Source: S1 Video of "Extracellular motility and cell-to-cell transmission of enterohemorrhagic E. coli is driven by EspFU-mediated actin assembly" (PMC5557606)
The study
EPEC and EHEC stay outside the host cell, attach tightly to its membrane and cause filamentous actin to assemble beneath them in structures called pedestals. The two pathogens trigger pedestals through different signalling routes. The authors infect several kinds of cultured cells with EPEC, EHEC and engineered strains to ask what pedestals do during infection.

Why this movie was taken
It is part of the basic live description of pedestals on non-polarized cells. NIH3T3 mouse fibroblasts stably expressing mCherry-actin (red, host actin) were infected for 3 h with EPEC expressing GFP (green, bacteria), then imaged live. Single panel, two colours merged, fluorescence microscopy with a 100x objective; the methods give 26°C for fibroblast imaging. One image every 30 s; the printed clock (min:s) runs from 00:00 to 45:00. Scale bar 10 µm. The caption does not describe any drug treatment.

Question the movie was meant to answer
How do an attached bacterium and the host actin associated with it behave over time on a living cell?

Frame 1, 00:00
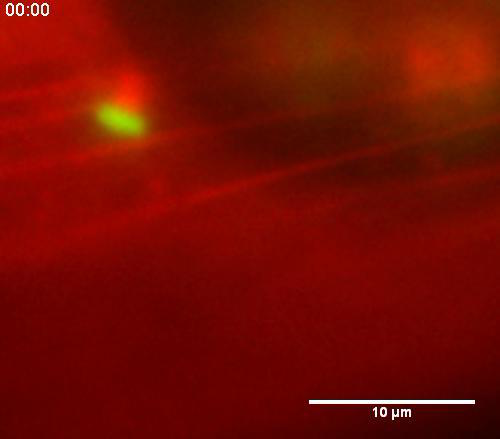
A single EPEC sits on the fibroblast and has already concentrated host actin beside it, so the infection has reached the pedestal stage before filming starts. The GFP-labelled rod is about 3 µm long, and a dense mCherry-actin patch 1-2 µm across abuts one flank near one end, brighter than the surrounding cytoplasm. From other work, EPEC injects Tir through its type III secretion system; Tir inserts into the host plasma membrane and binds the bacterial adhesin intimin. Clustered Tir is phosphorylated on tyrosine by host kinases and recruits Nck, which activates N-WASP and then the Arp2/3 complex, so branched filaments grow against the membrane under a bacterium that stays outside.

The fibroblast also keeps its own contractile architecture: long, roughly parallel stress fibres pass close to the bacterium and across the cell. Pedestal and fibres therefore probably draw on the same actin pool. Blurred actin and faint GFP signal farther along the cell may be other infected sites out of focus.

The actin lies to one side rather than all around, so the pedestal may be tilted and seen partly from the side. One frame cannot show turnover or movement; the movie will test whether this actin persists, reshapes, or travels with its bacterium.

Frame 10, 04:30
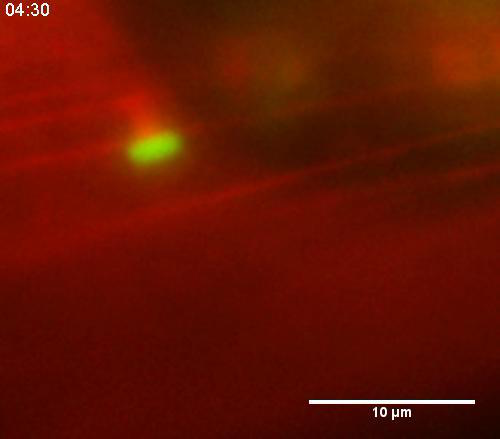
The attached EPEC is travelling across the fibroblast with its pedestal trailing behind it, as expected if actin assembly under the membrane pushes it along. The bacterium moves about 2.6 µm in 4.5 min (roughly 0.6 µm/min), while nearby stress fibres stay nearly in place, so drift of the cell or stage cannot explain most of this. It heads roughly away from its actin for the first minute, then bends to about 45° off that line and slows, so something besides the push probably helps steer it.

The rod also swings through about 40°, and the actin contact shifts from near one end toward the other half of the flank. Probably an off-centre push supplies torque, though membrane tension or the underlying fibres could also steer it.

The actin patch follows the bacterium, becoming fainter and drawn out. In other studies, pedestal filaments polymerise at the membrane and disassemble at the base; such turnover would let the pedestal move, but bleaching or defocus may contribute to the dimming.

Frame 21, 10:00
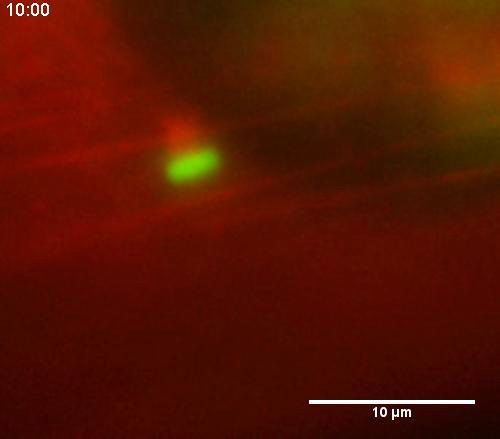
The EPEC keeps travelling over the fibroblast with its pedestal attached, but in two phases: about 2.4 µm by 08:00 (roughly 0.7 µm/min), at a shallow angle of about 25° to the stress fibres, then only about 0.5 µm over the next 2 min, turning across them. The fibres hold their place, so this is still movement over the cell.

The rod tilts by about 20° and then swings most of the way back, while actin stays on the same flank. The early path is oblique to the bacterium-pedestal axis, so actin push alone may not set direction; membrane tension or the fibre cortex probably guides it, and the fibre ahead might resist the later advance.

The drawn-out actin gathers into a compact, brighter patch by 05:30-06:30, then becomes more diffuse. That recovery argues against bleaching as the whole cause of the earlier dimming and fits continued filament assembly and loss. The later fading accompanies dimmer actin across the cell, so bleaching or defocus may contribute.

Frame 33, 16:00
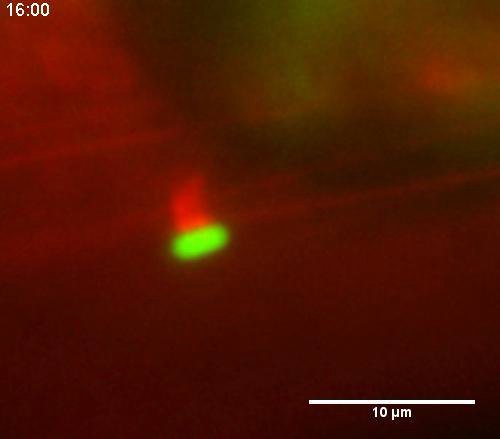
The EPEC now moves in line with its pedestal, as expected if filaments assembling under its membrane contact are pushing it. After a pause with slight backtracking to 11:00, the bacterium advances about 5 µm in 5 min (near 1 µm/min), broadside and mostly away from its actin. It crosses the stress fibre ahead while the fibres hold their place, so that fibre was at most a brief obstacle.

The advance is not straight: by 13:00 the bacterium sidesteps more than 1 µm, the rod tilts by about 15-20°, and its pedestal leans with it, its far end lagging; both straighten by 14:30. The pedestal changes from a diffuse patch of about 2 µm into a column of 3.5-4 µm by 15:00, brightest against the bacterium. The far end then advances by 16:00 and the column shortens slightly as the rod tilts again, probably from uneven push or drag. Growth at the membrane outpacing loss at the base, followed by loss catching up, would explain this; a rigid column sliding as a whole would not lengthen or leave its far end behind. The bacterium also sharpens, so better focus or a flatter pedestal may exaggerate the lengthening and brightening.

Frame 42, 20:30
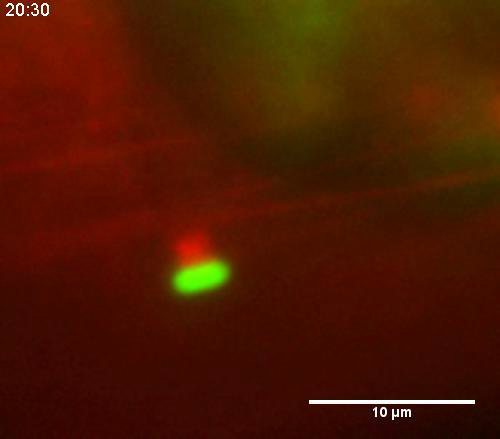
The EPEC slows sharply and its pedestal shortens, as expected if actin assembly under the bacterium falls off while filament loss at the far end continues. The bacterium advances about 1.6 µm by 17:30 (near 1 µm/min), with the far end keeping pace and column length nearly constant. It then covers only about 0.5 µm in 3 min, almost stopping after 19:00, while the far end still closes in and the column shrinks from about 3 to 2 µm. The stress fibres stay nearly in place.

A column sliding as a whole would keep its length, so simple sliding does not explain this later phase. The actin is also brightest against the bacterium at first but later farther back in the stub, which fits weaker assembly at the membrane. Falling Tir-Nck-N-WASP signalling or rising membrane resistance could slow it; this movie cannot tell which. A pedestal tipping upright would also look shorter, and bleaching may add to the dimming.

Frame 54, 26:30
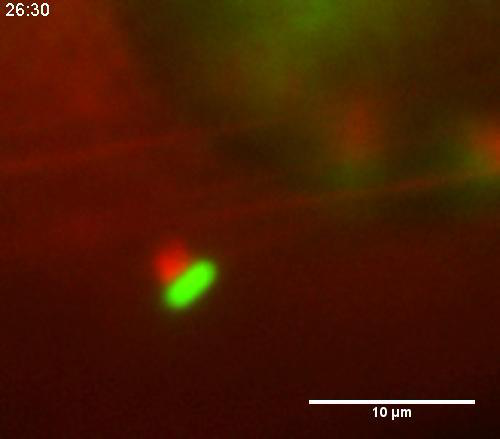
The pedestal now appears to be near steady state: the EPEC has almost stopped travelling, but actin remains concentrated beneath it. The bacterium moves only about 0.7 µm in 6 min (near 0.1 µm/min), mostly sideways rather than away from its actin, while the pedestal stops shrinking and holds at about 2 µm. Filament assembly at the membrane probably just matches loss at the base, although slow turnover of a stabilised stub would look the same. The densest actin again abuts the bacterium after 24:00, so the weakening of assembly inferred earlier did not progress to collapse.

What continues is rotation. The rod turns by about 25-30°, mostly after 21:30, and the pedestal swings with it on the same flank, as expected if the Tir-intimin attachment holds them together. Uneven filament growth or a shifting base could supply the torque.

Farther along, a defocused actin patch travels about 4 µm with faint GFP beside it by the end. Beyond it, at the limit of the view, a brighter GFP body with actin on one side appears from about 24:30, probably another EPEC with its own pedestal. If the travelling patch is also a pedestal on this fibroblast, the stall is local rather than a cell-wide loss of actin assembly.

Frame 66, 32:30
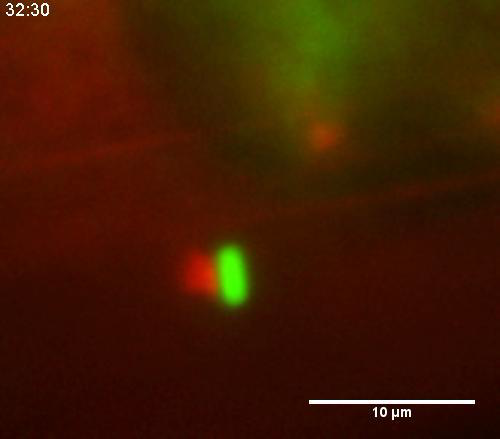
The EPEC resumes travel, so the stall was temporary and actin assembly beneath the bacterium had not been exhausted. It barely moves until 28:30, then speeds up to about 0.7 µm/min, covering roughly 2.5 µm in all, while the stress fibres stay nearly in place. The pedestal dips slightly below 2 µm during the stall and lengthens by about 0.4 µm as the bacterium accelerates, its far end following. Assembly at the membrane slightly outpacing loss at the base would explain this, although a flatter pedestal would also look longer.

The rod turns by about 50°, mostly after 28:30, with the pedestal swinging along on the same flank. The restart does not begin along the pedestal: until about 31:30 the bacterium runs some 40° off the line leading away from its actin, and its heading bends by less than 20° while rod and pedestal swing round to meet it. The pedestal's orientation therefore does not simply set the heading here. Uneven filament growth along the contact probably turns the rod, though membrane tension or drag could align it with a path fixed by something else.

The distant actin patch becomes more compact, but the faint GFP beside it fades as GFP haze strengthens on its other side, weakening its identification as a single pedestal.

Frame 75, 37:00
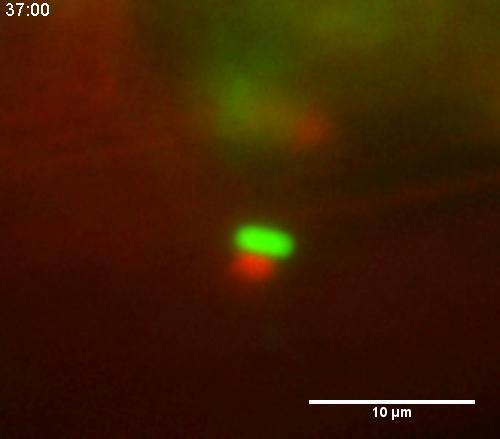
The pedestal keeps driving the EPEC along a curve, and its axis now lines up with the heading. The bacterium covers about 2.8 µm in 4.5 min at a fairly steady 0.6-0.7 µm/min, slowing a little at the end, while the stress fibres stay nearly in place. The rod turns by about 70° in the same sense as before, fastest at the start. The pedestal swings with it on the same flank, and the path bends from along the nearby fibre to across it, within about 20° of directly away from the actin.

The pedestal shortens from about 2 to 1.5 µm by 34:30 without any drop in speed, then holds. Loss at the base probably overtakes assembly briefly before the two match again, although a more upright pedestal would look the same. The dense actin sits slightly toward the rod's inner end on this curve, where an off-centre push alone would turn it the opposite way. This weakens the simple torque idea here: the offset may be older filaments lagging on the curve, with the turn coming from uneven assembly, a shifting base or membrane tension.

The distant GFP haze moves several micrometres while the actin patch near it shifts only about 1 µm, so their pairing remains doubtful.

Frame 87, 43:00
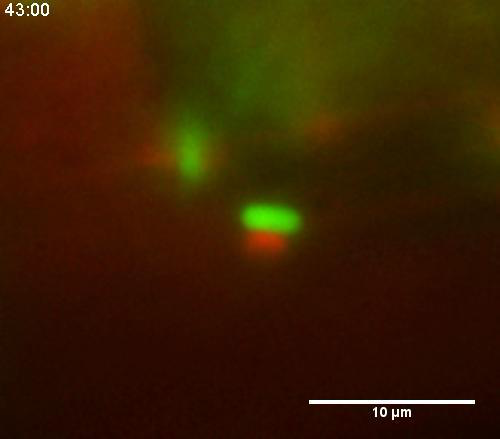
The EPEC slows but keeps advancing away from its actin, so pedestal-driven travel weakens without stopping. It covers about 1.5 µm in 6 min (near 0.25 µm/min), almost none of it after 42:00. The pedestal follows, shortening only slightly to about 1.5 µm or a little less, so weaker assembly at the membrane is probably still nearly matched by loss at the base. Its dimming alone is weak evidence of falling assembly, because the nearby stress fibre also fades.

The turn runs on for a last 15° or so to 38:30, then gives way to rocking by about 10°. The actin stays offset toward the inner end until about 40:30 and only then moves closer to the middle of the flank. A delayed return after the turn ends supports the idea that older filaments lagged on the curve and were slowly replaced.

The distant GFP haze moves roughly 4 µm, mostly before 40:00, then sharpens into what is probably a second EPEC with faint actin on both sides, perhaps its own pedestal. It moves away from the earlier actin patch, which stays nearly in place, so that patch is unlikely to be its pedestal.

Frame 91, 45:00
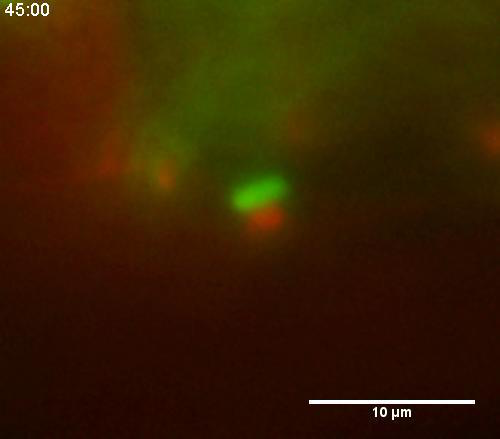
The EPEC resumes travel with its pedestal still attached, so the second slowdown, like the first, was temporary. After a small backward step at 43:30 shared by neighbouring structures, and therefore probably drift, it advances about 1.9 µm in the last 1.5 min (near 1.3 µm/min), away from its actin and as fast as its earlier long run. Neighbouring actin shifts mainly sideways, so drift does not explain this advance. The pedestal follows, lengthening slightly to about 1.5 µm or a little more, as expected if renewed assembly at the membrane briefly outpaces loss at the base; the bacterium dims and blurs at the same time, so defocus may exaggerate this.

The rod also turns by about 25-30° after 43:30, so turning had only paused at 43:00. The pedestal swings with it and stays near mid-flank, favouring uneven assembly or a shifting base over a strongly off-centre push.

The probable second EPEC blurs to faint haze while an actin spot beside it becomes compact. This could be its pedestal with the bacterium out of focus, but the pairing remains unproven.

Across 45 min, the main bacterium keeps actin on one flank through repeated runs and stalls.

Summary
An EPEC outside a fibroblast keeps host actin concentrated at its attachment site, and this pedestal travels with it for the whole 45 min. From other work, Tir clustered by intimin recruits Nck, N-WASP and Arp2/3, so branched filaments grow against the membrane beneath the bacterium. The pedestal already exists at 00:00. The bacterium then alternates runs and stalls: it moves at about 0.6-0.7 µm/min early on, slows by 10:00, and runs at about 1 µm/min from 11:00 to 17:30, when the pedestal stretches to 3.5-4 µm. By 20:30 the pedestal has shortened to about 2 µm, and the bacterium nearly stalls until 28:30. It resumes along a curve, slows again before 43:00, and restarts at about 1.3 µm/min by 45:00. Its path totals roughly 20 µm, but it ends only about 9 µm from its start. Changing balance between filament assembly at the membrane and loss at the base probably explains these changes, with no visible exhaustion.

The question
The movie answers clearly that one attached EPEC and its actin behave as a persistent, mobile unit: actin abuts the bacterium at 00:00, 10:00, 26:30, 37:00 and 45:00 while the bacterium travels over stress fibres that stay nearly in place. The pedestal lengthens (15:00), shortens (20:30) and swings with the rod (26:30-37:00). Most runs after 11:00 head within about 25° of directly away from the actin, but travel is oblique by about 45° before 07:00 and 40° at 29:00-31:30. It answers mechanism only partly. Actin-driven pushing fits, but filament turnover was not measured, nothing was inhibited, and focus and bleaching affect actin brightness. In similar fibroblasts EPEC pedestals averaged 1.02 µm/min (range 0.40-2.09), and inhibiting Arp2/3 or N-WASP roughly halved this (PMC6310289), so these runs are ordinary pedestal speeds. It follows one bacterium clearly; the distant candidates are too blurred or too brief to show how typical this is.

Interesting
1. The pedestal makes a U-turn: between 21:30 and 45:00 rod and pedestal rotate through roughly 180°, largely in one sense, and heading reverses. At the restart (29:00-31:30) the heading leads and the pedestal axis swings round to meet it, so the pedestal does not simply steer. Uneven filament assembly, a shifting base or membrane drag could turn it. The rotation is near certain; its cause is not. Tracking many bacteria with labelled N-WASP or Arp2/3 would test it.

2. Speed and length are only loosely linked. The pedestal lengthens as each run after 11:00 gathers speed (12:00, 31:00, 44:00) and shortens as the first stall sets in, yet travel at 1 µm/min or more occurs with a column of almost 4 µm (15:00) and a stub of about 1.5 µm (45:00), and at 33:00-34:30 it shortens without slowing. Filament loss at the base may set length partly separately from assembly. Confidence is moderate, since tilt and focus change apparent length. Three-dimensional imaging, photobleaching and cofilin depletion would test it.

3. Actin occupies only part of one flank throughout, even during turns. The active Tir-intimin contact may be restricted or self-maintaining. Confidence is moderate, because thin actin elsewhere could be missed. Labelled Tir and intimin imaged at super-resolution would show whether they cluster there.

